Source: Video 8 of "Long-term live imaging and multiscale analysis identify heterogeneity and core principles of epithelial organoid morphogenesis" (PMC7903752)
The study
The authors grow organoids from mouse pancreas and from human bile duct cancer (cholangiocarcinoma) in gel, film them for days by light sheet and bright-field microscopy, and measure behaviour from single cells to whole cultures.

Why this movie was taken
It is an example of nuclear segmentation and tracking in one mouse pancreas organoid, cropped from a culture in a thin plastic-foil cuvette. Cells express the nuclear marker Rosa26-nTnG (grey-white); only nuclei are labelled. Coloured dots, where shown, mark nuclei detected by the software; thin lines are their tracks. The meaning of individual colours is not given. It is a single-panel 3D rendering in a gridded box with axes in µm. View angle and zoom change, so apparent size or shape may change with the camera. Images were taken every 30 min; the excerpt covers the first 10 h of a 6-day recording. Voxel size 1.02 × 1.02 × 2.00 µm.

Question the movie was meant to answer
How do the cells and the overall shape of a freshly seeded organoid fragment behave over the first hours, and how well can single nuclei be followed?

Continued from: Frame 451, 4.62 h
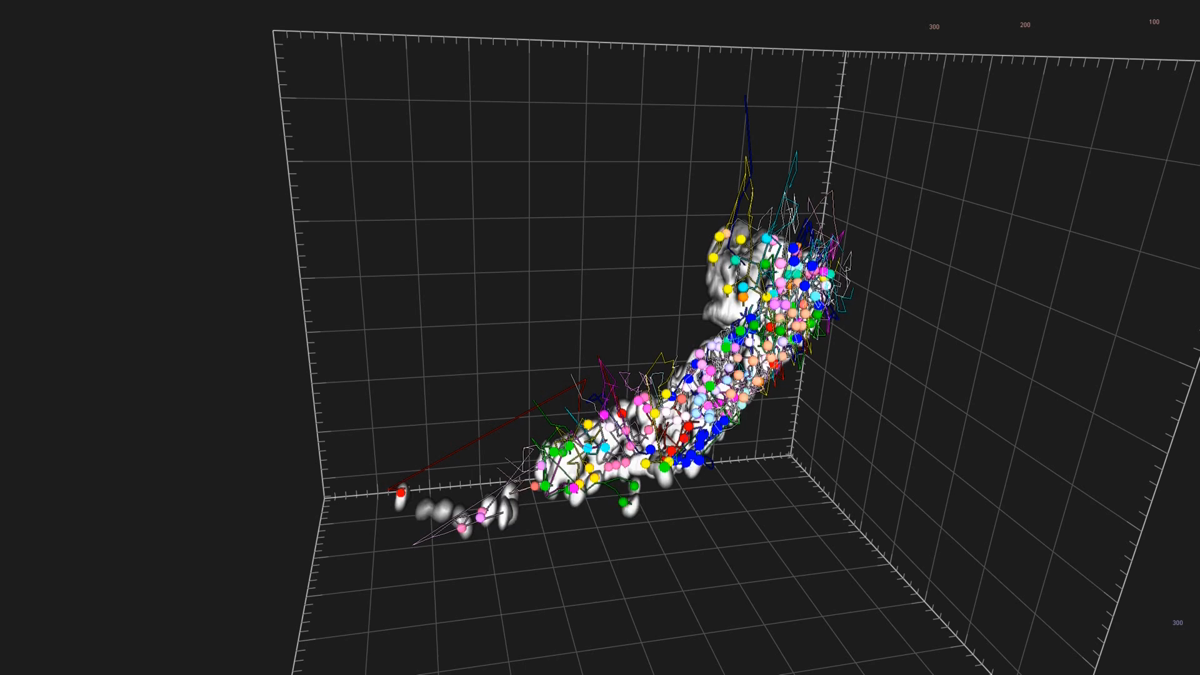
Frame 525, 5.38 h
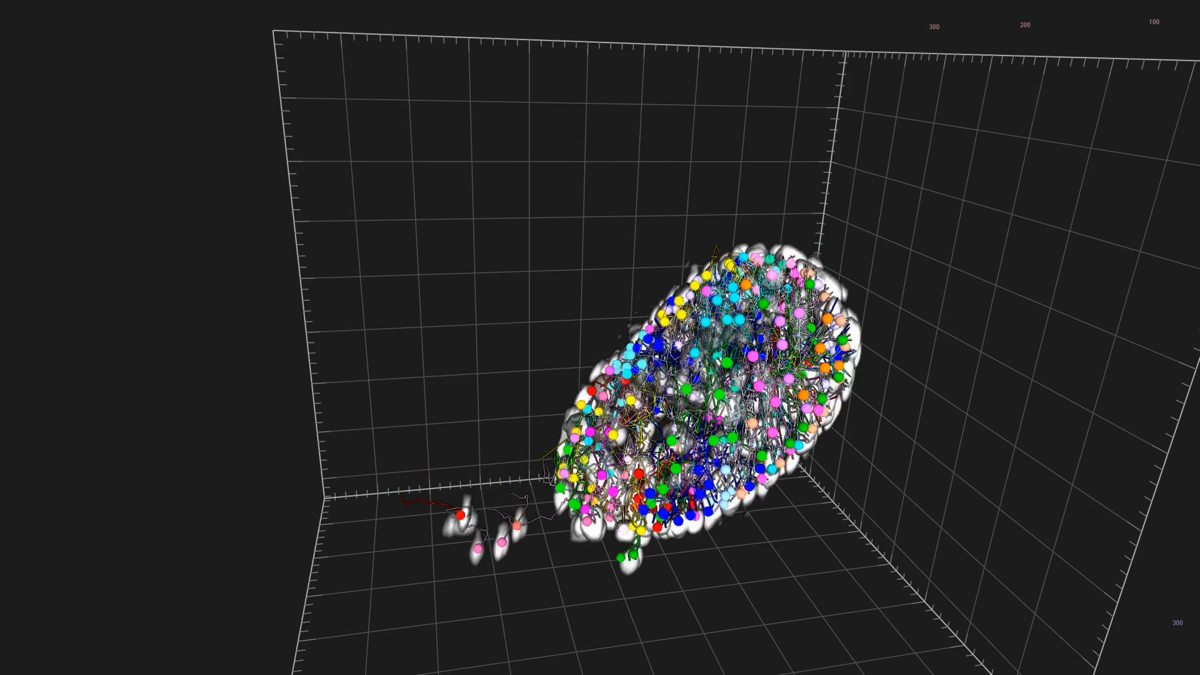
The organoid changes from contracting to inflating: its wall rounds up into a shell without lengthening. The curled cup first sinks fully into the band, leaving a bean; then the concave side bulges out and the body roughly doubles in width. This takes about 19 image steps, or some nine hours, slow enough for secretion, unseen divisions and cell rearrangement all to contribute. The fixed view rules out a sheet merely turning to face us. Nuclei now line a continuous rim and spread across the face, as expected of a hollow, single-layered wall. The edges have probably sealed, letting ion-driven water entry pressurise a lumen, though leakiness cannot be judged.

Dots multiply, but I would credit mainly better detection as crowded nuclei separate; some divisions may be hidden. Same-coloured patches near the upper end and along the base stay roughly in place, suggesting that the sheet stretches with little cell mixing. Dots and tracks lag the nuclei by one step on parts of this run, so those near the growing rim sit slightly inside it.

Most hanging nuclei below rejoin the wall, but one body remains outside and by the end carries two dots on what look like two touching nuclei. I earlier called the outermost tail nucleus left behind; nuclei there do draw closer, then stall as a small group outside the swelling shell.

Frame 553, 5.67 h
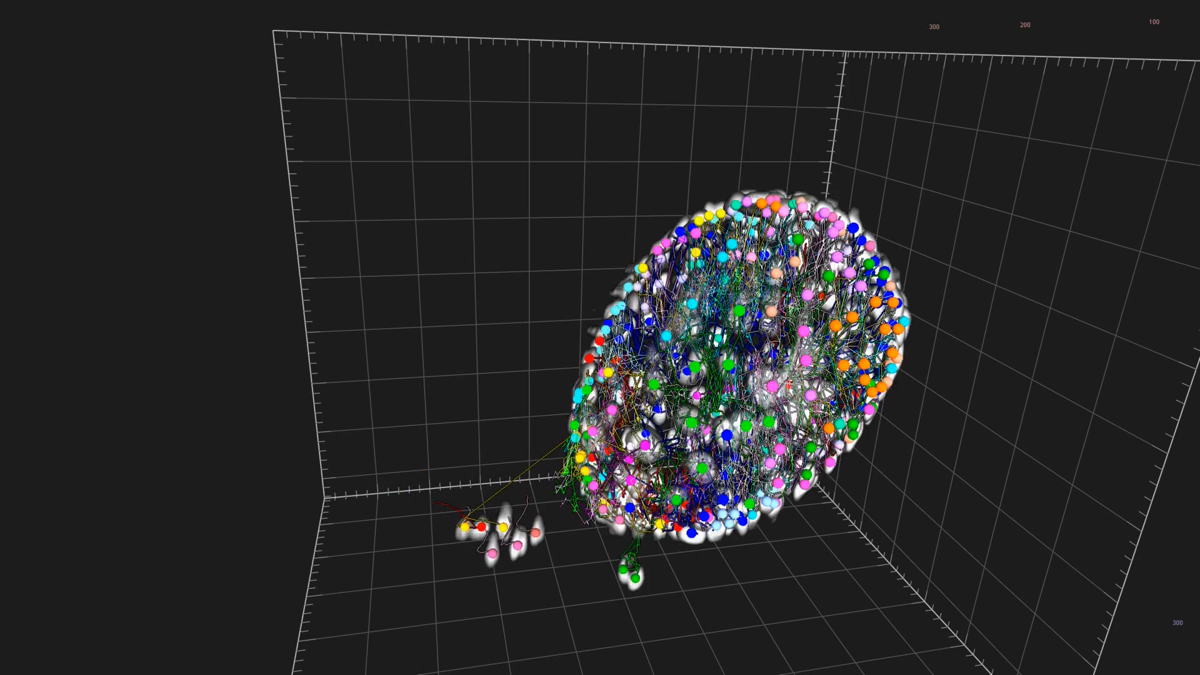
The organoid keeps inflating: from a tilted oval with one nearly straight side, it becomes almost round. Its outlined face grows by about 40% over seven image steps, some three and a half hours. The formerly concave side now bows outward, the lower corner smooths, and the opposite wall and top advance while the base stays nearly fixed. This steady rounding strengthens the case for a sealed wall holding fluid under pressure, which would push out the flatter regions. Nuclei on the near face look broad, round and more widely spaced, while those at the rim form a thinner edge, probably because stretched cells and their nuclei are flattening. Growth by division could add to the area, but dots come and go from step to step, so their numbers cannot measure it.

The body hanging below stays a pair, although its two nuclei overlap on some steps and it then looks single; this argues for two neighbours and against a division here. The outlying group gains one distinguishable nucleus; division or separation of overlapping neighbours could explain that. That group, which I called stalled, shifts slightly toward the organoid, perhaps pulled through matrix or residual contacts. The long straight track joining it to the wall is probably a mislink.

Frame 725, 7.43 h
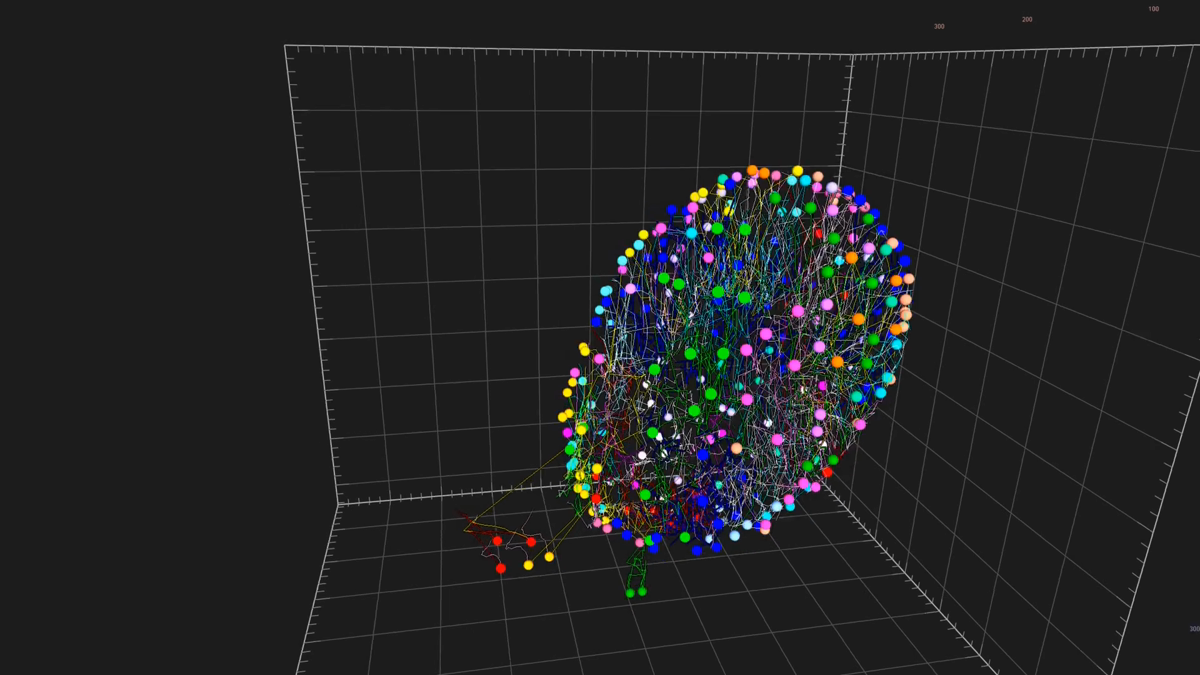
The organoid takes five more steps of inflation, about two and a half hours, and its outlined face grows by roughly a fifth. Its top advances most, its base and outer sides shift a little, and nuclei on the near face now sit as a looser, more even array. This fits a sealed lumen still gaining fluid and stretching the wall. A few nuclei at the top look streaked outward, which I would not read as cells leaving.

The tissue then holds still while the nuclear signal fades to nothing. Every dot stays put, so this is a display change, not cell death or reporter loss, and no biological time passes.

With only dots and tracks left, the dots then jump back to the arrangement they had one step before the last inflation step, so the movie has begun a second rewind and the organoid is not rearranging its cells. Mostly up-and-down tracks cover the face, consistent with the tissue's early descent and later swelling, with neighbours carried together. The hanging pair stays close to but outside the base, and by the end of inflation the outlying group has edged further inward, perhaps through residual contacts or deforming matrix. Changing dot colours and numbers there make lineage claims unsafe.

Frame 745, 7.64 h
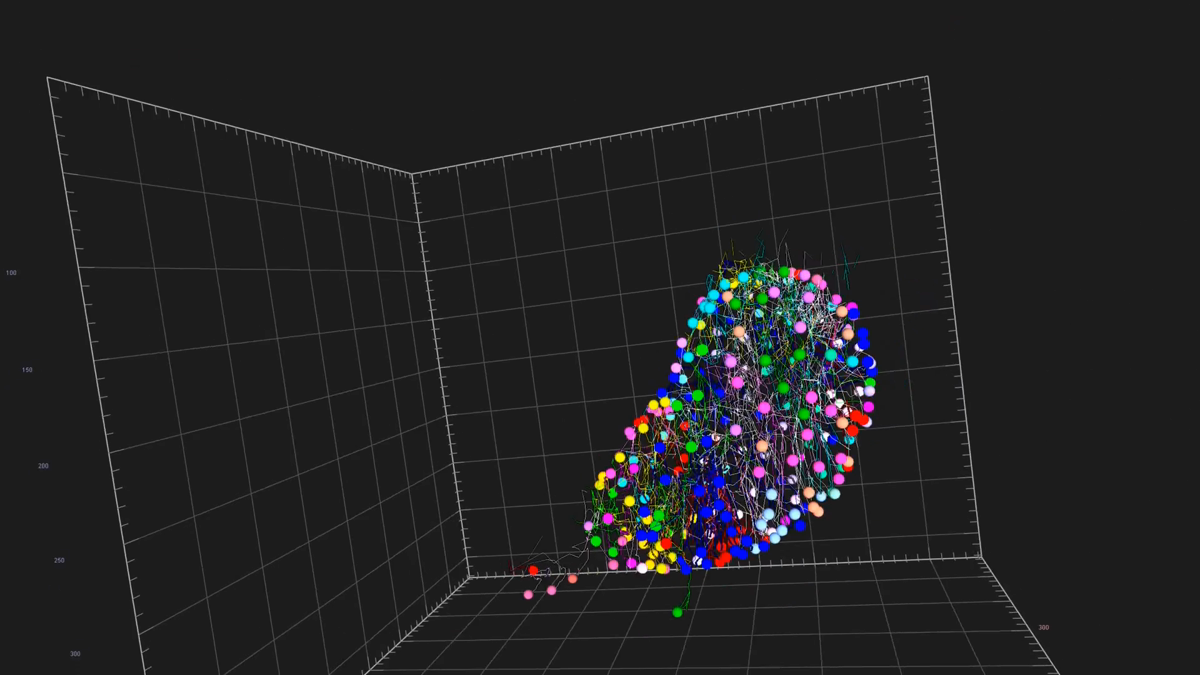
The organoid shrinks from its rounded, inflated shell back to the bean with one hollowed side, but this is the second rewind, not a collapse. Pancreas organoids could lose lumen fluid through leaks or rupture, yet a leak would hardly restore the same bean, with the concavity on the same flank. The tracks shorten along with the organoid, as trails of past positions do when time runs backward; a collapsing shell would keep adding to them. The change is stepwise and gradual, and the turning view adds to the narrowing, though rotation alone would not bring the dots at the base so close together.

Run forward, the same sequence shows the hollow flank filling and the crowded base spreading as the wall stretches. Same-coloured patches at the base and lower flank keep roughly their places, which supports neighbours moving as a joined sheet. Short tracks now stand beyond the shrunken top, marking positions those cells held earlier, before they descended. The hanging pair flickers between one and two dots, so detection, more than division, probably explains its changing number.

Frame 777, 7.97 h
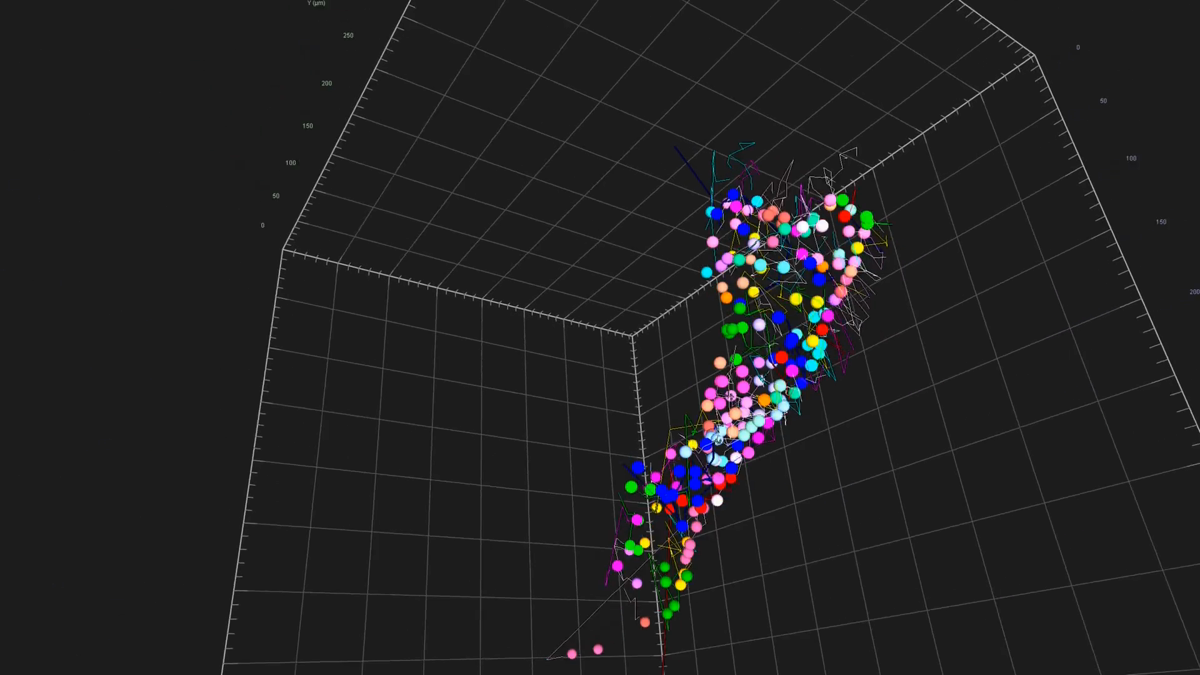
The organoid continues back through its early history, from bean to open, torn fragment, so I still read this as rewound time and not rupture of the shell. The view also swings round and exaggerates the narrowing, but rotation alone would not open the upper end around a sparse centre or split the lower end into two prongs. Run forward, these flaps and prongs draw together into one compact body before the wall inflates, probably by tension passed between joined cells.

The tracks standing above the bean now make sense: the receding upper tissue moves back up into them, so those cells did descend together as the cup sank.

Same-coloured patches keep their order along the fragment, from bend to lower arm, through this large shape change, which supports a connected sheet with little mixing. The hanging nucleus returns to the tip of one prong, so it was probably a trailing cell of that flap. Fewer dots mark the fragment than the shell; merged or missed nuclei could explain much of this, so I would not equate the difference with divisions.

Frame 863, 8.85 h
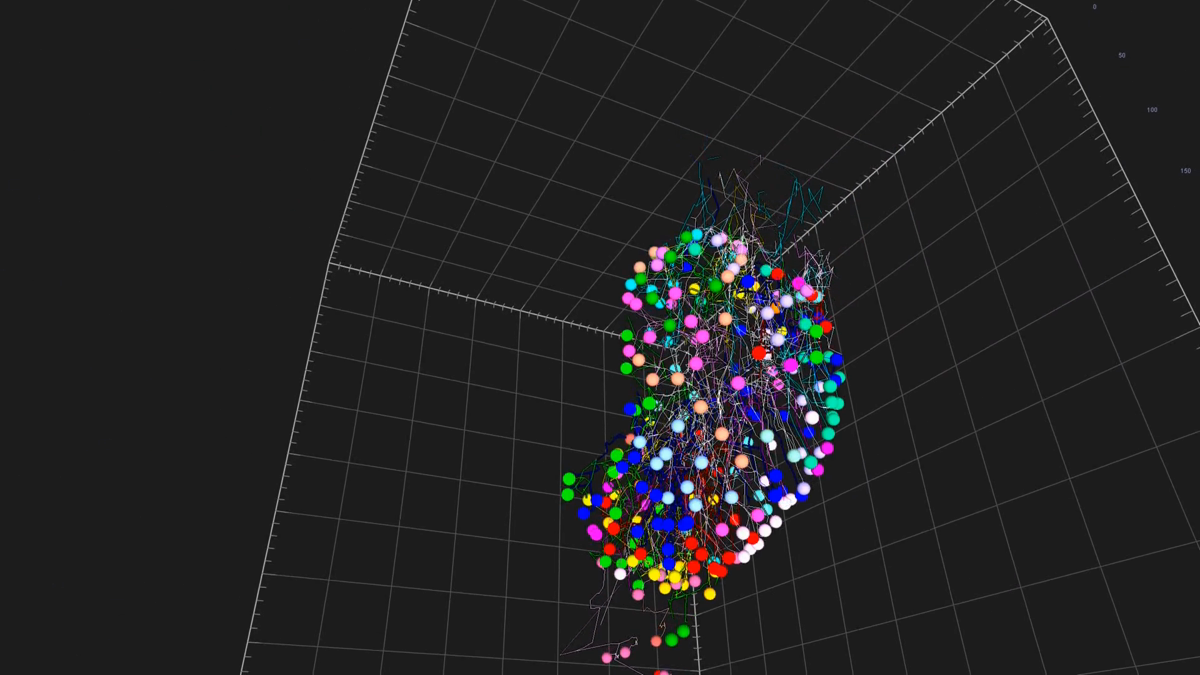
The organoid re-forms from the torn fragment a second time. Rewound time first reaches the widely open start, with flaps spread and prongs apart, then turns forward. The upper flaps descend and the lower prongs draw up and merge, giving a short, thick body that then widens, most strongly at the end of this stretch. The view is almost fixed during this forward run, so the widening is real. Because this angle differs from the first one, the tissue must be gaining depth as well as face area, which strengthens the case for a fluid-filled shell over a sheet turning to face us.

Inflation is uneven from this side: one flank bows out into a smooth rim of nuclei, while the opposite flank keeps a notch above a protruding lower lobe, perhaps where flaps joined or the wall resists stretching.

Tracks fan from the formerly crowded bend toward the base and bulging flank, and same-coloured patches spread without much mixing, as expected of a stretching sheet. A few nuclei remain outside the base. Dots increase, but improved detection could mask or mimic division.

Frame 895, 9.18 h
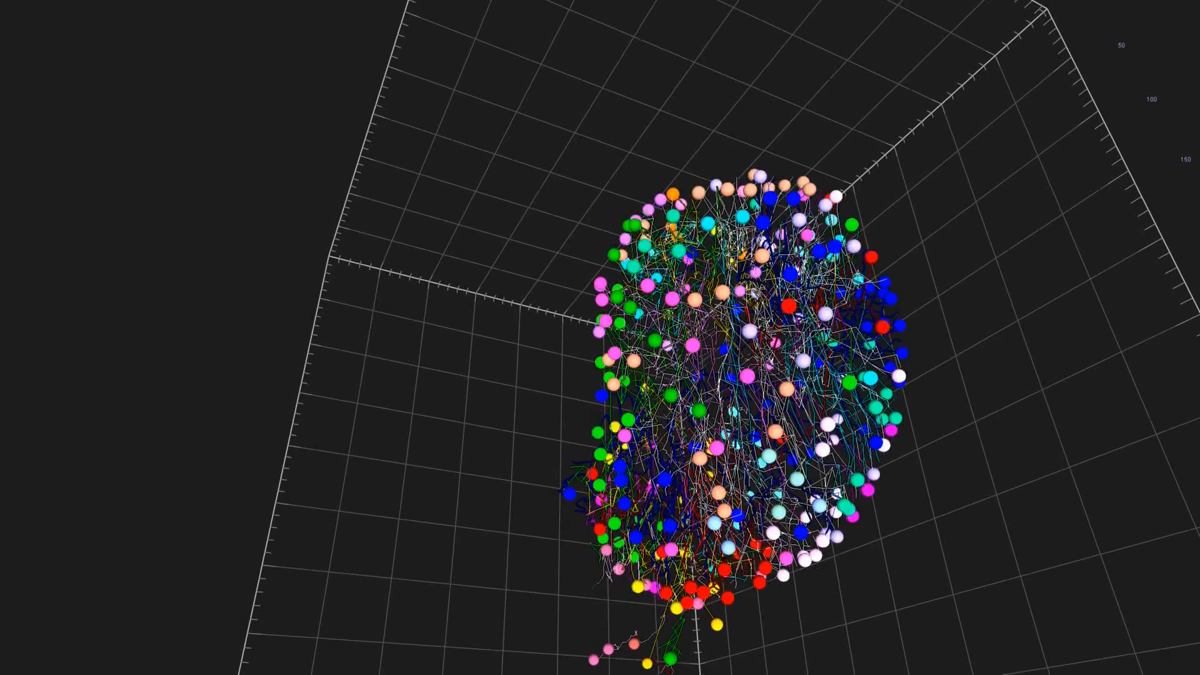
The organoid keeps inflating, and the fluid-filled wall pushes out where it was least expanded. Over eight image steps, about four hours, its outlined face grows by roughly 60%, while the detected nuclei rise only about a fifth. Its top and bowed flank advance steadily while the base hardly moves, perhaps held by matrix or the outlying cells. The notched flank fills last: the wall above the lower lobe moves outward until nearly level with it, while the lobe itself stays in place. This argues against my suggestion that the notch marked a wall that resisted stretching; it probably was a fold or late-opening region. Pressure smoothing a sealed shell fits this order better than local growth.

Nuclei on the near face space out, and same-coloured patches on the flanks and base spread with little visible mixing. The rising top now covers the tracks that stood above it. Those tracks record the earlier descent, so the wall has grown back into space the tissue left while contracting. One nucleus still projects beyond the lobe, and a few stay below the base. Changing dot numbers and colours, even between neighbouring steps, still cannot establish divisions.

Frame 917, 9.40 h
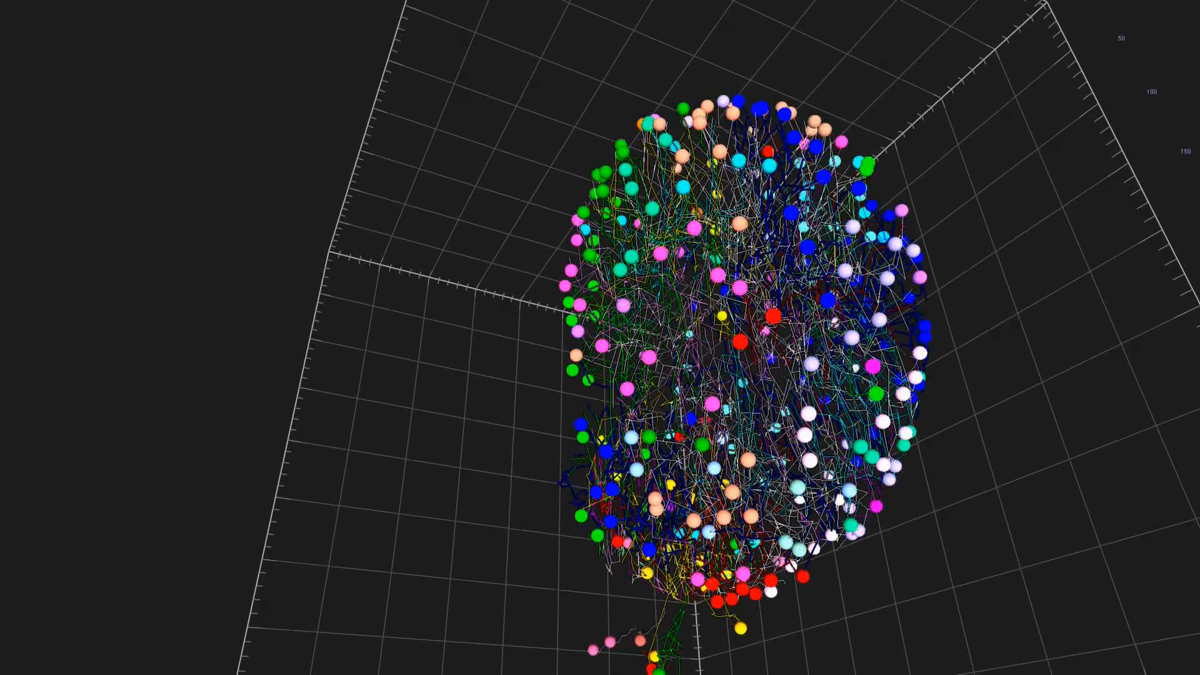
The organoid keeps inflating, now mostly by lifting its top and pushing out both flanks while the base stays put. Its outlined face grows by roughly a third over a handful of image steps, probably a few hours, with the box almost still, so this is real expansion. Detected nuclei do not multiply to match and sit farther apart on the near face. That fits a sealed wall stretched by incoming fluid, although missed nuclei could hide some divisions.

The notched flank has finished opening: the wall above the lobe now bulges slightly beyond it, leaving only a shallow dent, which supports an unfolding region over a stiff one. The fixed base and nearly stationary outlying cells suggest matrix or residual contacts hold that end.

I leaned too hard on colour as evidence of little mixing: the upper flank's dots switch wholesale to another colour and back within two steps, so that patch cannot mark stable lineages. The gradual, collective wall movement remains better evidence for a joined sheet.

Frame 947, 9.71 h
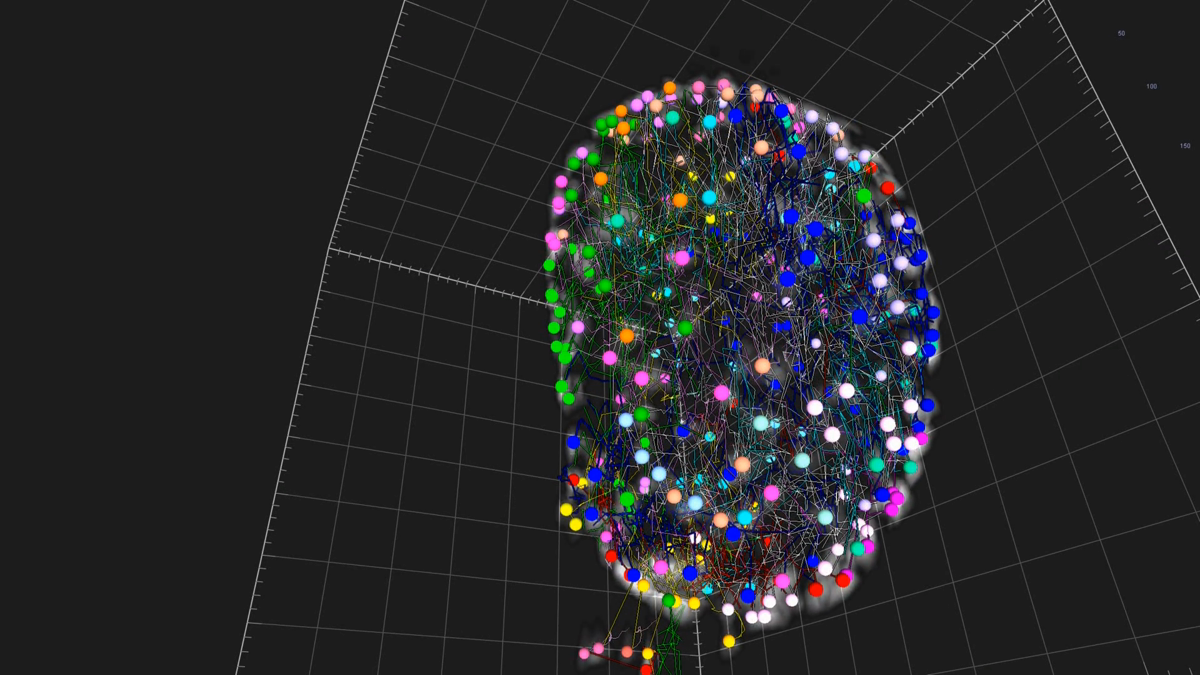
The organoid takes a few last small steps of inflation, then is held still. Its top and both flanks edge outward, and this time the base also bulges slightly, with the nearby outlying cells shifting the same way. I described the base as fixed, but it is better seen as slower to yield: fluid pressure probably stretches the whole sealed wall, while matrix or residual contacts only slow that end. The outlying cells may be pushed by the wall or carried by deforming gel.

The nuclear signal then fades back in while every dot stays put, so this is a display change and not reporter induction, and no biological time passes. Returning nuclei lie under the dots along a continuous rim, supporting both the single-layered shell and good detection there. They are brightest at the base, probably because nuclei remain crowded or overlap along our line of sight, so missed cells are likeliest there. Before the hold, colours at the base kept switching, so divisions still cannot be counted.

